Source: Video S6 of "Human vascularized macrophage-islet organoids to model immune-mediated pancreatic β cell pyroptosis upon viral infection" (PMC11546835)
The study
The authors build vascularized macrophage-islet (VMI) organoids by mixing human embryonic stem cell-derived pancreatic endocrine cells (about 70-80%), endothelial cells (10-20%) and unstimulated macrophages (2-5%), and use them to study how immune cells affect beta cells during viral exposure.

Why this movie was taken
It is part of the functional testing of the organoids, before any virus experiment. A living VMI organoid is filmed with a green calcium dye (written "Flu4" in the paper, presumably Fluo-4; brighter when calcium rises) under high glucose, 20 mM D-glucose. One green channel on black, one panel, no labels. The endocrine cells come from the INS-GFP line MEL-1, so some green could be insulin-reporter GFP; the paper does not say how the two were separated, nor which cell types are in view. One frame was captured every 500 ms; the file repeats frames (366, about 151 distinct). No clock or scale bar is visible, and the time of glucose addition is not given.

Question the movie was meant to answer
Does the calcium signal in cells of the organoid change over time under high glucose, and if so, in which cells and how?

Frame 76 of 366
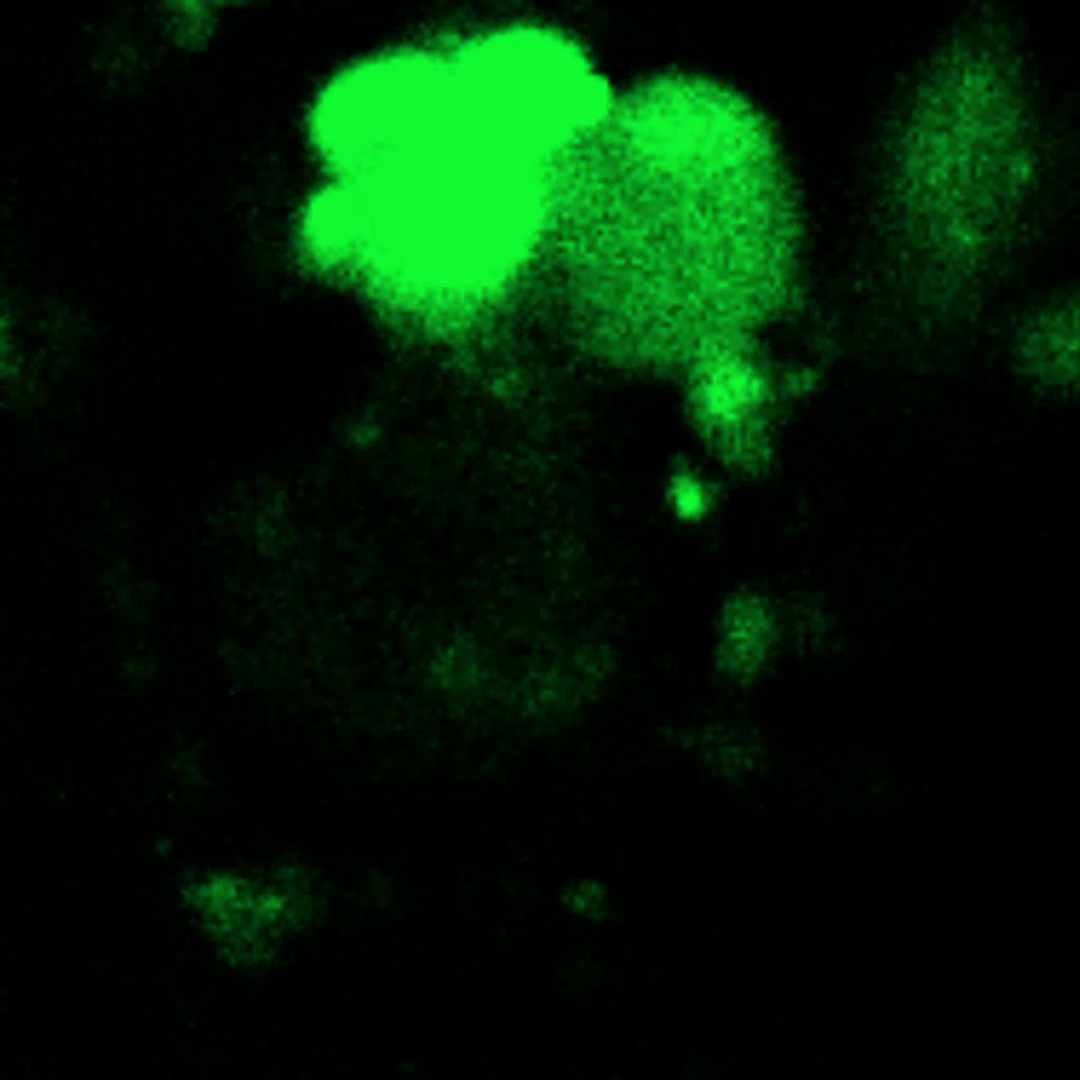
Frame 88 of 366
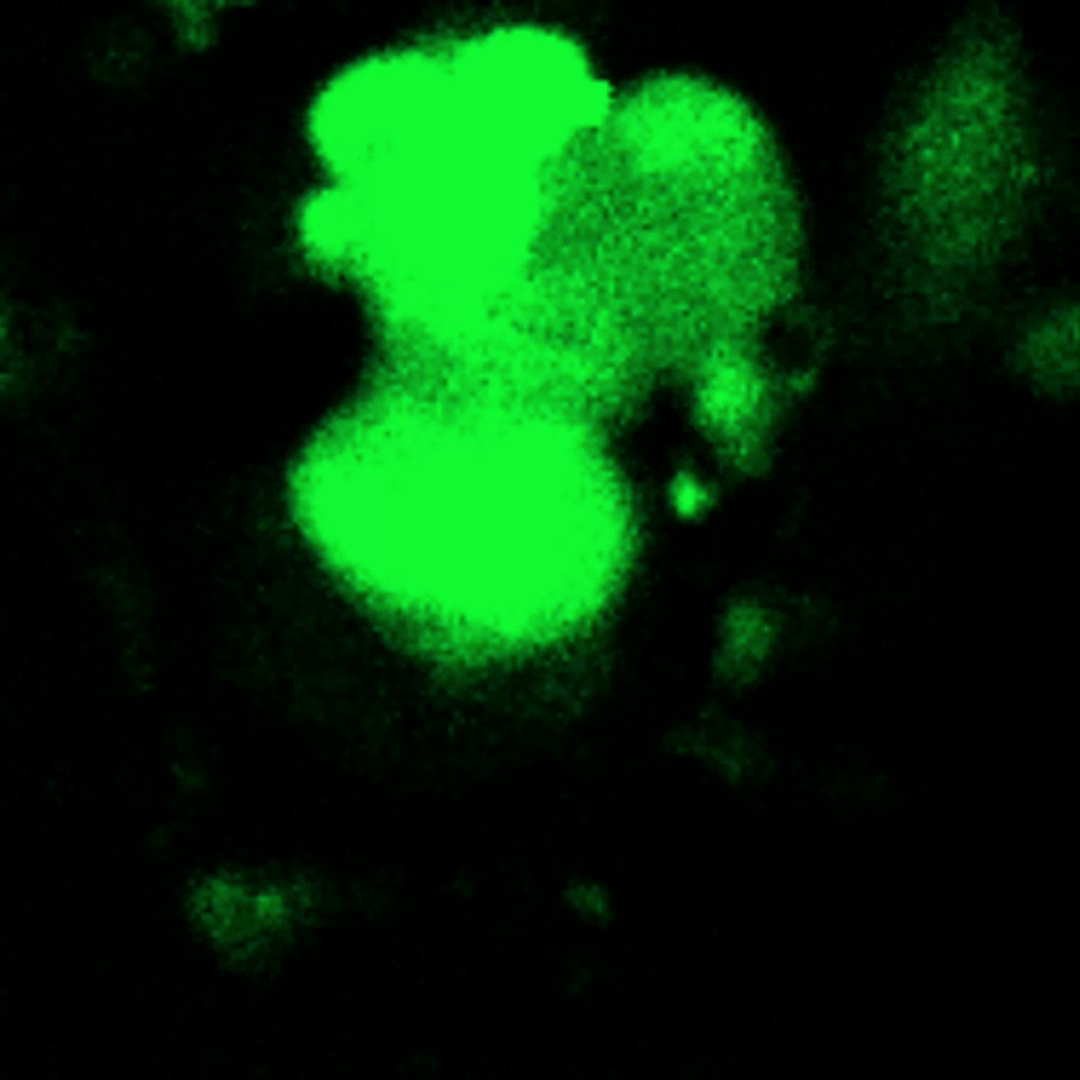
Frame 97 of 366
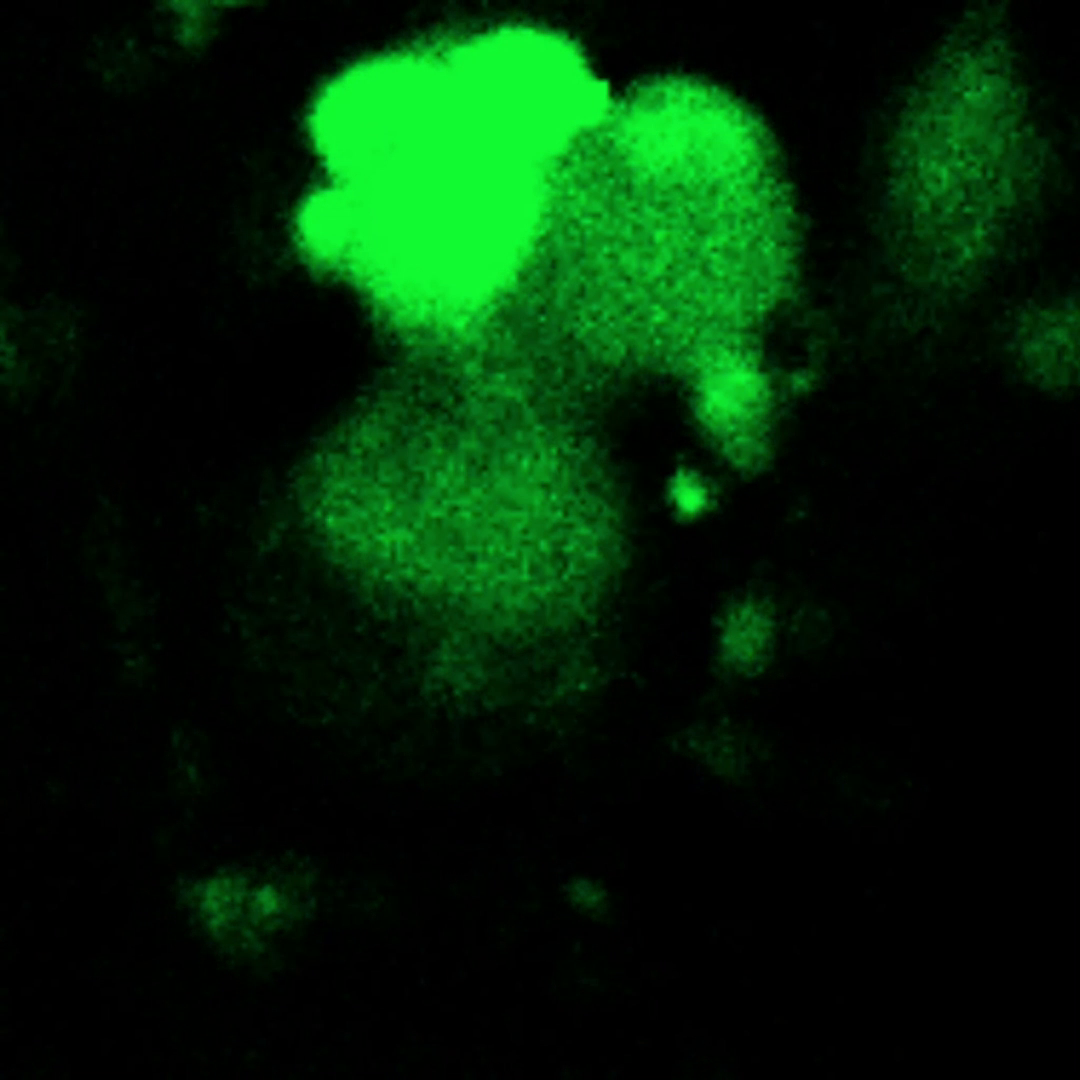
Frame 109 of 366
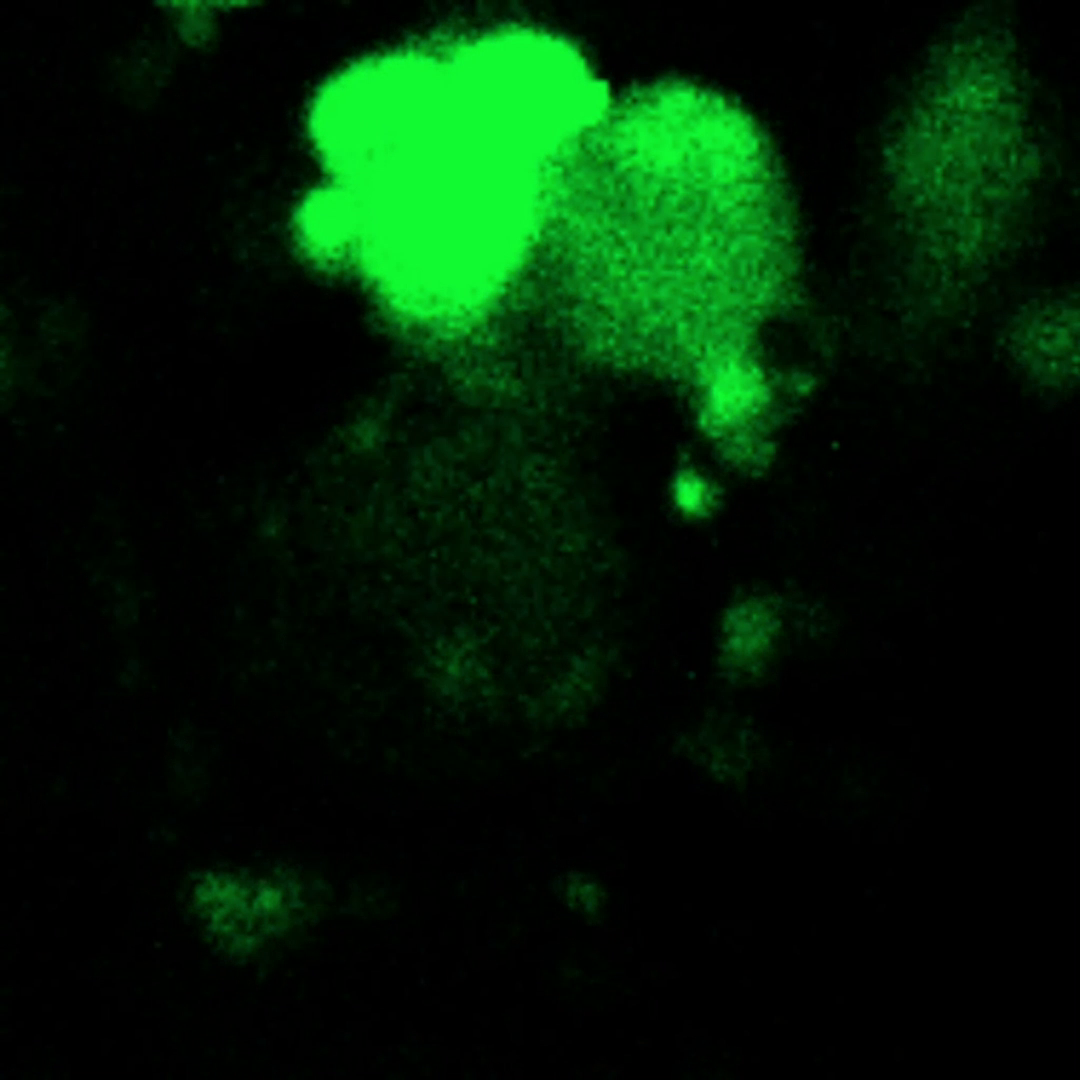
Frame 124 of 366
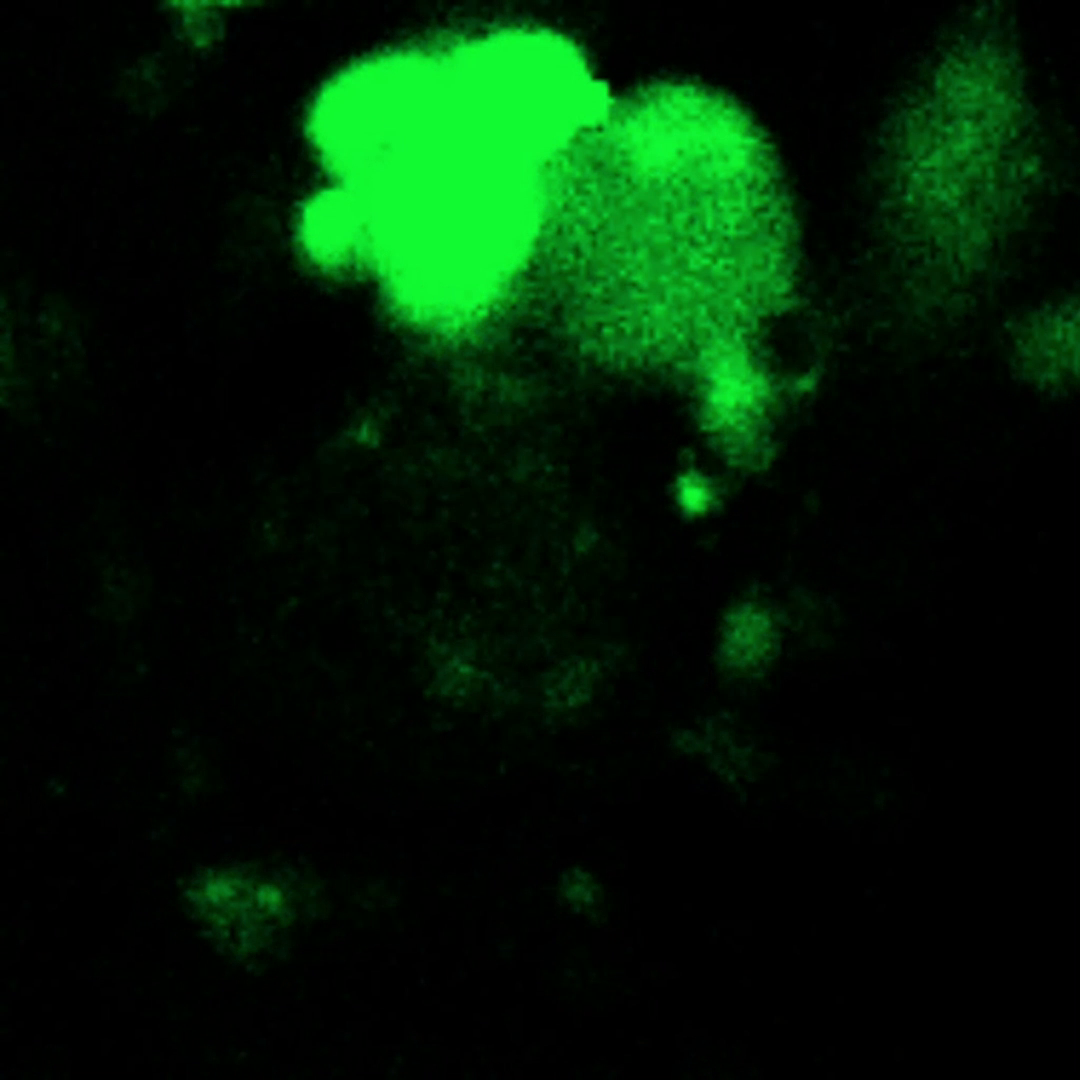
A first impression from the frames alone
The only clearly active unit rests almost dark, which suggests little INS-GFP in it. Seen: before and between pulses the active unit falls to near background (frames 76, 124, 172, 238, 286), while the cluster stays at the ceiling and the rounded body stays intermediate without pulsing. Background: the endocrine cells come from an INS-GFP line, and the reporter would share this channel with the dye. A cell with strong insulin-reporter GFP should keep a steady floor that calcium clearance cannot remove. Inference: the pulsing unit is probably low or negative for INS-GFP, so it may be a weakly insulin-expressing or non-beta endocrine cell, an endothelial cell or a macrophage. The steady bright bodies are better candidates for GFP-rich, overloaded or damaged cells. This weakens the simple reading that the visible pulses show a glucose-responsive beta cell. The caveat is that display contrast and gain may hide moderate GFP.

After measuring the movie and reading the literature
The pulsing cell may lack bright insulin reporter
The one strongly flashing cell in this organoid falls to about one-twentieth of its flash brightness between flashes, which leaves little room for a bright insulin reporter in it, but the reporter was never measured there, so the movie cannot say whether it is a beta cell.

The decisive test is missing: nobody imaged GFP alone, or stained, the cells in this movie. What follows concerns one strongly pulsing unit in one organoid.

In the insulin-reporter line, a beta cell should carry steady green GFP, and the calcium dye shares that colour. A cell that flashes with calcium should therefore sit on a floor set by its GFP. The first reader noticed that the flashing unit goes almost dark between flashes.

That is right in substance. The file contains 61 distinct images, about 30 s. The unit fires five large pulses and one small one, from a floor of 10-14 grey levels to a clipped ceiling near 250. Its core is below 5% of the ceiling in 36 of 61 images. The floor is still above background. The bright cluster is clipped throughout, so its calcium cannot be judged. The unclipped steady areas show no comparable transient.

"Only active unit" is wrong. A larger, dimmer body partly behind it has one clear independent transient. So two of two bodies with visible transients rest dark, although pulses are easiest to see over a dark floor.

Could the display have hidden a real floor? If display is linear, pixel noise excludes a cut above about 5-6 grey levels, and artificial cuts are recovered. But a cut of 20 combined with gamma 1.5 escapes the test, and late images lean slightly towards a small cut. The loophole is open.

The paper plots these pulses in Fig. S4L, rising 25-32-fold over baseline. Of 1040 image windows that reproduce those amplitudes, 1010 lie in the box around this unit, and the second body's event is absent from the plot. The four ROIs therefore very probably sample one unit. The passages read do not discuss GFP overlap or its identity.

Strong INS-GFP in this unit is unlikely (about 65% confidence). "Non-beta" is untested and does not follow. Beta cells are 41-44% of these organoids and delta cells 16-22%, while endothelial cells and macrophages are each below 1%. Reporter brightness varies widely in dye-free Video S7, so a weakly reporting beta cell fits. Stem-cell islet cells can oscillate even in low glucose, and no low-glucose trace is shown, so neither identity nor glucose dependence is established. What the steady bright bodies are cannot be told.

This is a caution of a known kind: others stain the imaged cells or use a red beta-cell sensor. It limits what Video S6 says about beta cells. It does not touch the separate insulin-secretion data.

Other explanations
These overlap: identity and GFP level are separate questions.
1. Weakly INS-GFP-positive beta cell, ~30%. For: in mmc8 (1 frame, 158 non-granular spots from a peak finder, not segmented cells; virus-exposed, clipped projection) GFP runs from ~39 (5th percentile) to the ceiling. Against: nothing decisive.
2. Beta cell of ordinary GFP hidden by low gain or display, ~30%. For: no calibration; cluster clipped; gamma loophole. Against: no cut above ~5-6 grey if display is linear.
3. Delta, alpha, progenitor or other non-beta cell of the endocrine culture, ~35%. For: delta 22%, progenitor 13%, alpha ~4.5% by RNA in Fig. 4D; stem-cell islet cells can oscillate even in low glucose (PMC9287162). Against: no marker.
4. Endothelial cell or macrophage, ~5%. For: both in the mix. Against: each under 1% in Fig. 4D, though dissociation may lose them; no shape evidence.
5. Steady bright bodies are GFP-rich: cannot tell. Overloaded dye or damaged cells look the same; cluster clipped; the spindle's rise (67 to 111) is not expected of steady GFP alone.
6. Focus or motion artefact: rejected. One-image rises with neighbours steady.

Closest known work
Nearest: PMC4390334 (passages opened). Fluo-4 in whole islets, then insulin, NKX6.1 and glucagon staining of the same cells; the most responsive cells were INS/NKX6.1 positive, alpha cells differed. Same need to identify imaged cells; differs in having no GFP-dye overlap.
PMC9287162 (passages opened): heterogeneous calcium in stem-cell islets, some oscillating in low glucose; used red RIP2-R-GECO1 for beta cells. Avoids the overlap by design.
PMC6962644 (passages opened): INS-GFP hESC line, ~39% GFP+; sorted; no calcium passage found.
PMC11546835 (source): same pulses plotted, no GFP argument found.
Left as new: only the specific point that the unit plotted in S4L leaves little room for bright INS-GFP, and an unplotted second transient. No search result was seen to make this argument; titles and abstracts only.

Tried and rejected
A large black-level cut: not seen if the display is linear, but NOT excluded with gamma. Round body pulsing with the unit: rise decays with distance, so spill-over or overlap. Floor supplied wholly by the second body: weak correlation at rest, r = 0.24. Endothelial cell or macrophage as an equal candidate: lowered after Fig. 4D. Comparing GFP brightness between movies: rejected, gains unknown; only the spread within mmc8 was used. "Only active unit": rejected. Needed but impossible here: GFP image before dye, raw intensities, low-glucose baseline, staining of the same cell.

